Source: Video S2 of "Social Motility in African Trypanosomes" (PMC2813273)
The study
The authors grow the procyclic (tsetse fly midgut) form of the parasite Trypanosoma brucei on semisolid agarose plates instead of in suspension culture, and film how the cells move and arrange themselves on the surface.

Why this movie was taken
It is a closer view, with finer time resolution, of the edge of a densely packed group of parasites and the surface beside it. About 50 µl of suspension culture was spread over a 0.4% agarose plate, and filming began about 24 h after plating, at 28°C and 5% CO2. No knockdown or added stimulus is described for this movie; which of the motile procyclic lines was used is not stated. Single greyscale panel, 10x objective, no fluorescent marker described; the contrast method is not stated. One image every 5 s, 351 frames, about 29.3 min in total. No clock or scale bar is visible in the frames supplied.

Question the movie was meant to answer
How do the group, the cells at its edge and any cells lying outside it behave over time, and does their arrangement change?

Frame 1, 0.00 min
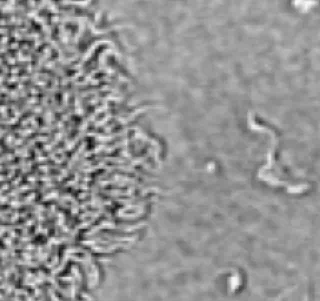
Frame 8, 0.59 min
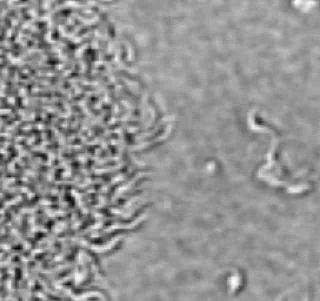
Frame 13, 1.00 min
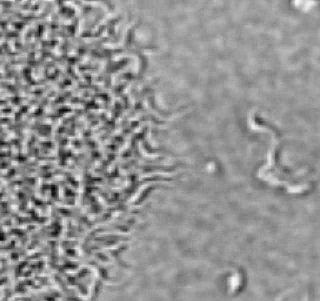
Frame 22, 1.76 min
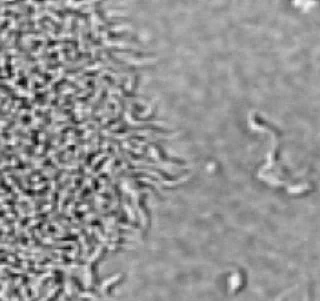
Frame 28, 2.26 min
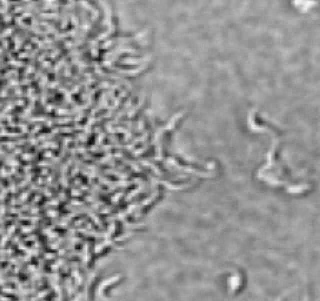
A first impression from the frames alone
The group repeatedly probes along one heading, toward the outside cells, and its reach declines after they are gone. Seen: wedges or strands extend along nearly the same heading at about 2.3, 4.7 to 5.2, 6.5 to 7.1, 8.1, 10.8, and 15 to 18 min, and most of them recede. Other parts of the margin make only short fans. The fullest wedge coincides with the chain being dismantled near 18 min. Later excursions follow the same heading but the packed edge retreats and ends near its starting position. Inference: a cue from the outside parasites could bias the projections. A wetted path, an agarose groove or local crowding would also do so. This is one group with one target.

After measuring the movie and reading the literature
Parasite group repeatedly reaches toward outlying cells, then relaxes
In one filmed group, insect-stage trypanosomes on agarose pushed out again and again along one line toward a few cells lying outside it, pulled most of them in, and then settled back to nearly the starting outline; this is the recruitment behaviour the authors themselves reported from this movie.

The deciding tests, such as removing the target or offering beads or bare agarose, cannot be run on these movies, so the cause stays untested. What can be said concerns one group and one target.

That group does reach out repeatedly along one line, toward a dot and a chain of cells outside it. I fitted a circle to the starting edge and measured how far moving cells reached in each direction. Of the large excursions (at least 50 px), 13 peaked in the sector facing the outside cells and 2 in all sectors not adjoining it. None of the 13 came before the first visible contact with the dot, at 2.3 min. Reach then grew to 44 px as a strand met the chain near 5 min, fell to 7 px, and climbed to 56 and then 89 px as the chain was dismantled. At the end the edge was back at its start. A bright speck as far away as the chain drew no more cells than the mirror-image direction. Drift, threshold choice and fading contrast do not explain this.

Several results limit the reading. The facing sector was already slightly ahead before contact (12 against 3 px), and tips came close to the dot without touching it, so a weak early bias is possible. The pre-contact window is short. Most withdrawals were partial. The target was not gone in the second half: faint cell-like filaments lay along the path until about 24 min, and a short one to the end, so late excursions may be visits to leftovers. The whole edge also swelled and shrank.

The best account is recruitment triggered by contact: rim cells move out and back, some meet outlying cells, and traffic concentrates there until most are drawn in. The order of events is seen; a signal carried by returning cells is inferred. A liquid bridge or wetted track could also make that path easiest, and the two cannot be separated here.

One pair of groups in the merger movie shows the same order, with a bridge that thins and re-forms while a third group is not joined. Video S1 is consistent but coarse. The projection movies show no wedges, but are too coarse for a firm negative.

This is the paper's own result. Its text describes scouts, return after contact, a 'pseudopod' and random early movement; Figure 2 shows extension, collapse, recovery and relaxation from this movie, and Figure S1 says projections form only after contact. What remains is small: angular numbers, the earlier dot contact, and the leftovers. The nearest later work concerns attraction to bacteria at a distance.

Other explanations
1. Passive mechanics (wetted track, liquid bridge, adhesion, surface tension pulling the edge back). For: one line reused, whole-margin relaxation, a lasting faint filament. Against: around 6 min the bare dot reappears on apparently clean agarose and tips swing away before returning. Film height not imaged; not excluded. About 40% as a contributor, compatible with the best account.
2. Remote attraction before contact. For: the rise in frames 15-27 and near misses of the dot. Against: tips also point elsewhere (frames 24-25), 12-24 deg gives the only pre-contact peak over 30 px. About 10%.
3. Geometry only: the dot lies off the middle of the visible arc and nearest the rim. Can explain the first touch and the pre-contact lead, but not 13 against 2 large excursions later. About 15% as the full account.
4. Artefact of drift, focus or counting still objects as front: about 3%. Single-frame spikes from bridging to the chain do occur, so exact peak counts in frames 98-219 are soft.

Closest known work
PMC2813273 (source; passages and figures opened): same movie, same conclusion. What is left as new: angular numbers, the earlier dot contact, leftover filaments and the retreat measured.
PMC7426175 (opened, passages): radial projections turn toward E. coli through a diffusible cue but not toward filter paper; T. brucei groups repel each other. Same: directed group movement. Differs: bacterial target, action at a distance, hours and centimetres.
PMC7987620 (opened, passages): single cells in projections shuttle between tip and base; protrusions extend from the whole periphery. Differs: no outside cells as target.
PMC8807625 (opened, few passages): pH taxis; the passages returned did not mention recruitment of outlying cells.
PMC13489481 and PMC11653114 (search openings only, not opened): finger formation and colony shape.

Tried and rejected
Texture-based front: rejected because it absorbs the still chain and stranded filaments; replaced by a motion mask. Frame-to-frame correlation to show the late filament is static: uninformative, since empty agarose correlates as highly (0.87); the filament's persistence rests on viewing frames. Periodic probing: not significant (p = 0.14). Speck as an avoided or ignored target: ignored, by comparison with its mirror sector. Remote bias before contact: weak lead only. Drift and duplicate frames: excluded.

